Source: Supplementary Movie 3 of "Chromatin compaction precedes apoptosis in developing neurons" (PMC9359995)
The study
The authors film the nuclei of developing mouse cortical neurons in primary culture, prepared from newborn mice, and test how chromatin organisation relates to cell death, using drugs and live imaging.

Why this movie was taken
It is a representative example of one neuron at day 8 in culture exposed to staurosporine (1.5 µM), a protein kinase inhibitor used to induce apoptosis. The neuron expresses histone H2B fused to mCherry, delivered by AAV under the human synapsin promoter; the signal, shown in greyscale, marks nuclear chromatin. Single panel, spinning disk confocal, 60x water objective; the methods describe 7 planes 2 µm apart projected into one image. One frame every 10 min. The printed clock runs from -30 to 380 min: a 30 min untreated baseline, then imaging in staurosporine. The scale bar is probably 10 µm (stated for Supplementary Movie 1, not for this one). No caspase signal is described for this movie.

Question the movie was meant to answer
Does the distribution of chromatin and the size or shape of the nucleus change after staurosporine, and if so, how and when?

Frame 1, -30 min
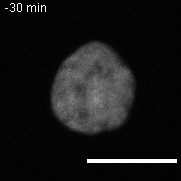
This postmitotic cortical neuron packages its DNA around histone octamers, and H2B-mCherry built into those nucleosomes reports local chromatin density. In a healthy neuron, open, transcribable chromatin fills most of the nucleus, denser heterochromatin gathers at the lamina, around nucleoli and in chromocenters (clustered pericentromeric repeats in mouse cells), and the lamina and cytoskeleton hold the nucleus in shape. Staurosporine will inhibit many kinases at once. In other cells and neurons this leads to mitochondrial cytochrome c release, caspase activation and eventually chromatin condensation. The experiment asks whether, when and in what order chromatin distribution and nuclear size or shape change.

At this point the neuron is untreated and its chromatin is dispersed: H2B fills a large, rounded nucleus, roughly 9 by 10 µm if the bar is 10 µm, with only mild contrast between regions. The few H2B-poor pockets in the interior are probably nucleoli or other chromatin-poor compartments, and the slightly denser central patch could be a chromocenter, though projecting several planes blurs such features. The nuclear border is continuous, with a shallow indentation on one side and no fragments outside it. Nothing here suggests pyknosis, but H2B alone cannot show whether death signalling has begun in the cytoplasm.

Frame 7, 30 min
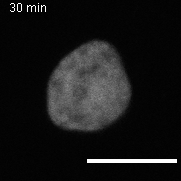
Half an hour into staurosporine, the neuron still keeps its chromatin open and its nucleus at baseline size, about 9 by 10 µm on the same bar assumption. Staurosporine generally blocks kinases within minutes, so this probably reflects the lag before death signalling, if it has begun, reaches the chromatin. H2B stays dispersed, without condensed clumps or a dense rim, and the H2B-poor pockets, probably including nucleoli, persist in roughly the same arrangement.

The nucleus does change shape, its border flattening and its shallow indentations shifting and smoothing out. This flexing was already under way before the drug, so it cannot be credited to kinase inhibition. Cytoskeletal forces on a compliant lamina are a likely cause, though slight rotation could contribute. The central denser patch, earlier suggested as a chromocenter, has become broader and less distinct, so it was more likely overlapping chromatin in the projection than one compact body.

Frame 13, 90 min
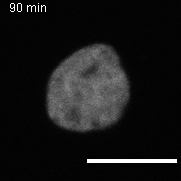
The neuron is still holding its chromatin open 90 min into staurosporine, but the chromatin-poor compartments inside the nucleus are reorganising. The elongated pocket near one pole deepens and thickens, most clearly from about 70 min. A diffuse weak area near the opposite border gathers into a rounder pocket from about 60 min, while the central pocket fades. These may be nucleoli or interchromatin spaces remodelling. The untreated control neuron of the same study sharpens and loses such pockets just as strongly over hours, so this need not be a drug effect. Slow rotation or flattening of the nucleus could also expose pockets previously hidden by chromatin in other projected planes, and H2B alone cannot separate these.

Chromatin between the pockets stays finely textured, with no dense clumps or rim and no rise in overall contrast above baseline, so apoptotic condensation is not evident. The nucleus covers about 75 µm², against 75-77 µm² before the drug, so it has not measurably shrunk.

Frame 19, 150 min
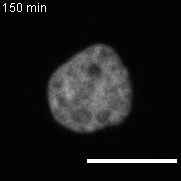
The neuron is now separating its chromatin into denser and sparser domains while the nucleus keeps its size. From about 120 min the even H2B texture becomes patchy, and by 150 min fine contrast is about a third above baseline. Dense patches stand out, most clearly one lying inside the nucleus, some 2.4 µm from a lateral border, between several chromatin-poor pockets. The untreated control neuron of this study shows no such rise over the same hours. Because contrast rises across much of the nucleus, local compaction is more likely than rotation alone, perhaps as kinase inhibition alters transcription, histone modification or the ionic conditions holding chromatin open. Early death signalling could also contribute.

The elongated pocket thins by 110 min, then returns as a compact, round one by 150 min, so its earlier deepening was not steady. Near the opposite border one pocket broadens and another enlarges into a rounded area. This rounding would suit nucleoli under transcriptional stress, but H2B cannot identify them.

The nucleus still covers about 76 µm², as before the drug. Its border stays continuous, without pyknosis or fragmentation: chromatin redistribution is preceding any clear shrinkage.

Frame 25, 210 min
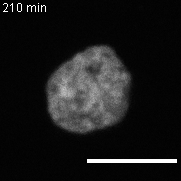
The neuron goes on segregating its chromatin gradually, then levels off from about 180-200 min, with no sign of collapse. The main dense domain strengthens from roughly 1.4 to 1.5 times the typical nuclear signal. It stays within about half a micrometre of the same place, inside the lateral border and beside the same pockets, so it is probably a lasting chromatin domain, although overlap in projection could contribute. It could be heterochromatin clustering, but H2B cannot distinguish that from other compaction.

Sparser compartments keep remodelling around it. A pocket next to the dense domain becomes clearer from about 190 min, while the two rounded pockets near the opposite border blur into an irregular band by 210 min. The pocket near the other pole persists but loses its round outline, which weakens my earlier suggestion of nucleoli rounding under stress.

The border bulges and flattens reversibly, and the nucleus keeps its projected area. Its mean H2B signal is about 15% above baseline, so some loss of nuclear height, which would concentrate chromatin, cannot be excluded; continued reporter expression could do the same. Three and a half hours into staurosporine, chromatin is redistributed without measurable shrinkage in projection, pyknosis or fragmentation; whether caspases are active is unknown.

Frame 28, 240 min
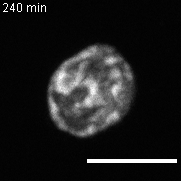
The neuron's chromatin has abruptly condensed, after holding its mild patchiness through 230 min. Within the next 10 min, H2B gathers into thick bands, clumps and a discontinuous dense rim beneath the nuclear border, leaving broad sparse spaces, and overall contrast doubles. Signal rises in the dense domains as it falls between them, so existing nucleosomes are probably being packed together.

The condensation partly follows the earlier pattern: a bright hooked band takes in the site of the lasting lateral domain, but is brightest more than 1 µm away, closer to the border. The slow segregation may have set part of the layout, but this step is far faster. That suggests a threshold event, such as caspase activation releasing chromatin-condensing factors, or ATP loss, which in HeLa cells compacts chromatin, probably by freeing divalent cations and polyamines (PMC3694102). H2B cannot distinguish these.

The nucleus becomes smoother, losing its shoulder near one pole, but stays oval, perhaps as cytoskeletal tension or lamina anchorage changes. Its projected area increases by about 5%, slightly beyond its earlier range, which may reflect brief swelling or flattening. There are no fragments, so strong condensation precedes shrinkage here.

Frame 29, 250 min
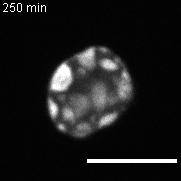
The neuron's chromatin is collapsing from connected bands into separate, smooth-edged masses, mostly lodged against the nuclear border. The hooked band closes up into one solid oval, bright enough to saturate, so its density is underestimated. The discontinuous rim breaks into a chain of smaller bodies. The sharp central strand gives way to two dim, diffuse masses, possibly chromatin drawn toward the upper or lower nuclear surface.

Sparse regions empty as the masses brighten, so nucleosomes are probably coalescing, with remaining lamina attachments holding many at the periphery. Rounding suggests cohesive chromatin minimising its surface. In cell-free apoptosis, a condensed ring likewise breaks into a "necklace", a step that needs DNase activity, and in cultured chicken DT40 cells a caspase inhibitor holds apoptotic condensation at the rim stage (PMC4223357). Caspase-dependent nuclease cutting may therefore be freeing the chromatin here, but H2B cannot show it.

The nucleus loses the slight widening of ten minutes earlier but is no smaller than before condensation, and faint signal outlines a common border. These are clumps inside one nucleus, so this is not yet clear nuclear fragmentation or shrinkage.

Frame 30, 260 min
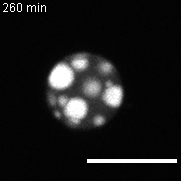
The neuron's nucleus is now contracting and rounding while its chromatin draws into near-spherical masses. It measures about 8.5 µm across, against roughly 9.5 by 10 µm ten minutes earlier, so projected area falls by about a quarter, well beyond its earlier flexing. This clear reduction follows the condensation seen at 240 min. Loss of water and ions could drive it, but a flattened nucleus released from cytoskeletal or lamina tension would also look smaller from above as it becomes spherical.

The saturated oval becomes a ball. One of the two dim interior masses becomes bright and round, and the irregular chain along the far border gathers into one solid body, while several smaller masses dim. That suggests coarsening, with cohesive chromatin, perhaps cut by nucleases, fusing into fewer, rounder bodies, although movement between planes may change brightness too. Faint H2B still fills the space between them, possibly residual nucleosomes or out-of-focus light, within one circular border, so the masses remain inside an apparently undivided nucleus.

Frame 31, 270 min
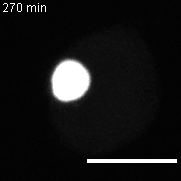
The neuron's nucleus has collapsed into one pyknotic mass, and its compartment boundary has probably failed. The separate bodies are gone, replaced by a single saturated mass of about 4 by 4.5 µm, with roughly a quarter of the projected area the nucleus had at 260 min. It lies close to where the largest body was. Its volume is of the same order as that of the earlier bodies combined, as far as saturation allows, so they probably fused as the space between them was lost. That extends the coarsening already seen. The merging itself fell between frames.

A very faint H2B-mCherry haze, absent ten minutes earlier, now fills an area of about 12.5 by 15 µm, well beyond the former nuclear border, with the chromatin against one side. Its off-centre position and distinct edge argue against glare, and dense nuclei in the study's other death movies show no such haze. Nuclear envelope rupture or leakiness probably let unbound histone, cleaved tag or small chromatin pieces into the cell body, which may be rounded or swollen. A ballooned nuclear envelope or membrane blister is also possible, since no membrane is labelled.

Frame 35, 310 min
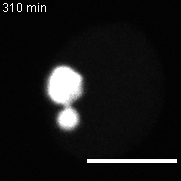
The neuron's pyknotic chromatin is now budding, so the collapsed nucleus does not remain one body. From 280-290 min a dimmer, softer-edged shoulder develops on one flank of the mass. It extends a small point by 300 min, and by 310 min a round bud about 2.4 µm across hangs from a thin H2B-containing neck. The main mass narrows slightly to about 4 by 4.4 µm, so the bud probably came from it.

A slow start followed by rapid rounding beyond a narrow neck suggests condensed, fluid-like chromatin herniating through a gap in a weakened lamina or envelope. In other apoptotic cells caspase-6 cleaves lamin A, which is linked to nuclear fragmentation (PMC2713420). Actomyosin can tear apoptotic nuclei apart, but staurosporine may blunt that force by inhibiting ROCK. A lobe hidden above or below the mass could also have swung out.

The faint haze encloses the bud and has spread from about 135 to 160 µm² since 270 min while dimming by about a fifth, so its summed signal barely changes. That fits a closed compartment swelling and diluting the H2B-mCherry it retains.

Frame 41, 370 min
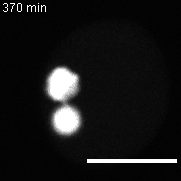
The pyknotic mass is emptying part of its chromatin into the bud, which supports herniation through a narrow opening over a hidden lobe swinging into view. The bud grows from about 2.4 to 3.1 µm across while the main mass shrinks from about 3.9 by 4.4 to 3.3 by 3.7 µm. Until 340 min the bud gains about three-quarters or more of the estimated volume the main mass loses, though saturation makes this approximate. After that the bud nearly stops growing as the neck fades without clearly breaking, yet the main mass keeps shrinking until about 360 min.

Surface tension alone should push chromatin from the smaller droplet back into the larger. A remnant lamina or envelope squeezing the main mass probably drives the outflow, stalling as pressures balance or the neck closes. The later loss without matching gain suggests further compaction, or some H2B leaching away. The persistent dim shoulder leading to the neck may be looser chromatin.

The haze spreads further, from about 160 to 180 µm², so its compartment is still swelling. It no longer dims as it grows: its summed signal rises by roughly 15% after 340 min, which would fit leaching from the main mass. Its boundary still retains H2B-mCherry, so it has not obviously burst.

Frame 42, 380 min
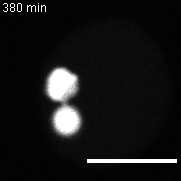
The neuron's dead nucleus is now nearly static, with its chromatin held as two linked bodies of unchanged size, about 3.3 by 3.7 and 3.1 µm across. The thin H2B-containing neck persists as at 370 min, so the bodies remain joined, but it does not show whether balanced pressures, stiffened chromatin or a narrowed opening stopped the transfer. The bud is round, as a free droplet would be, whereas the main mass keeps its corner and dim shoulder. That difference suggests that a remnant lamina or envelope, or a local gel-like state, still constrains the main mass.

The faint haze, now about 14.6 by 17 µm, is still spreading slightly without losing signal, so its boundary still retains H2B-mCherry with no sign of lysis by the end of the movie. In this neuron, mild chromatin segregation thus came first, then abrupt condensation at 240 min, nuclear contraction from 260 min, and late budding without visible separation. Which enzymes drove these steps remains untested here.

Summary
This neuron dispersed its H2B-marked chromatin through a large nucleus at baseline (-30 min), and kept it open for about 110 min in staurosporine while its border flexed as before. From about 120 min the chromatin separated slowly into denser and sparser domains, clear by 150 min, still deepening to about 180-200 min and then level to 230 min. At 240 min contrast doubled within 10 min as chromatin condensed into bands and a discontinuous rim, in a nucleus about 5% wider in area. By 250 min these had become separate masses, mostly at the nuclear border, in a nucleus back at its earlier size.

The nucleus contracted by a fifth to a quarter in area and rounded at 260 min. By 270 min its chromatin formed one pyknotic mass inside a faint, bounded H2B-mCherry haze. A bud emerged by 310 min, grew mostly until 330-340 min, and stayed linked to the main mass at 380 min. The haze kept spreading.

A slow preparatory phase followed by a threshold event fits this timing. Caspase activation, nuclease cutting and lamina failure could explain the later steps, as known from other apoptotic cells, but none was measured.

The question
Yes, both change in this neuron, and chromatin changes first. Its distribution becomes patchy by 150 min and strongly condensed at 240-250 min, while projected nuclear area stays at or slightly above baseline (about 75-81 µm², assuming a 10 µm bar). Contraction and rounding become clear at 260 min, collapse at 270 min, and budding by 310 min. Smaller shape changes began before the drug and cannot be credited to it.

The movie answers "whether" and "when" clearly for this cell, but "how" only partly. The study's one untreated control movie shows shifting pockets but no lasting rise in contrast, which supports a real change here without proving its cause. The order may not be general: a second staurosporine-treated neuron loses over a third of its projected area by 190 min, before its abrupt condensation at 200 min. Projection hides nuclear height, so volume could have fallen before area in the present neuron too, and no death pathway is reported.

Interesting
1. The dense domain present from about 120-150 min lies within the reach of the hooked band at 240 min, but the brightest mass forms more than 1 µm from it, nearer the border. Early domains may seed later condensation. Fairly sure of the overlap, unsure of continuity and cause. Test: track heterochromatin and H2B together in many neurons, with and without a caspase inhibitor.

2. Condensed chromatin behaves like a fluid: masses round up, apparently fuse by 270 min, then feed a round bud through a neck. Until 340 min the bud gains most of what the main mass loses, so a remnant envelope may squeeze it out. Fairly sure of transfer, unsure of the force. Test: label lamin and membrane, photobleach H2B, and block caspases or actomyosin.

3. A faint haze appears between 260 and 270 min and spreads from about 135 to 185 µm². Its summed signal stays within about 15%, as if a sealed, swelling compartment dilutes the H2B-mCherry it holds, with perhaps a little more entering late. It may be a swollen cell body or a ballooned envelope. Quite sure it is a bounded compartment, unsure which. Test: add plasma-membrane and envelope markers, with a membrane-impermeant dye to time lysis.

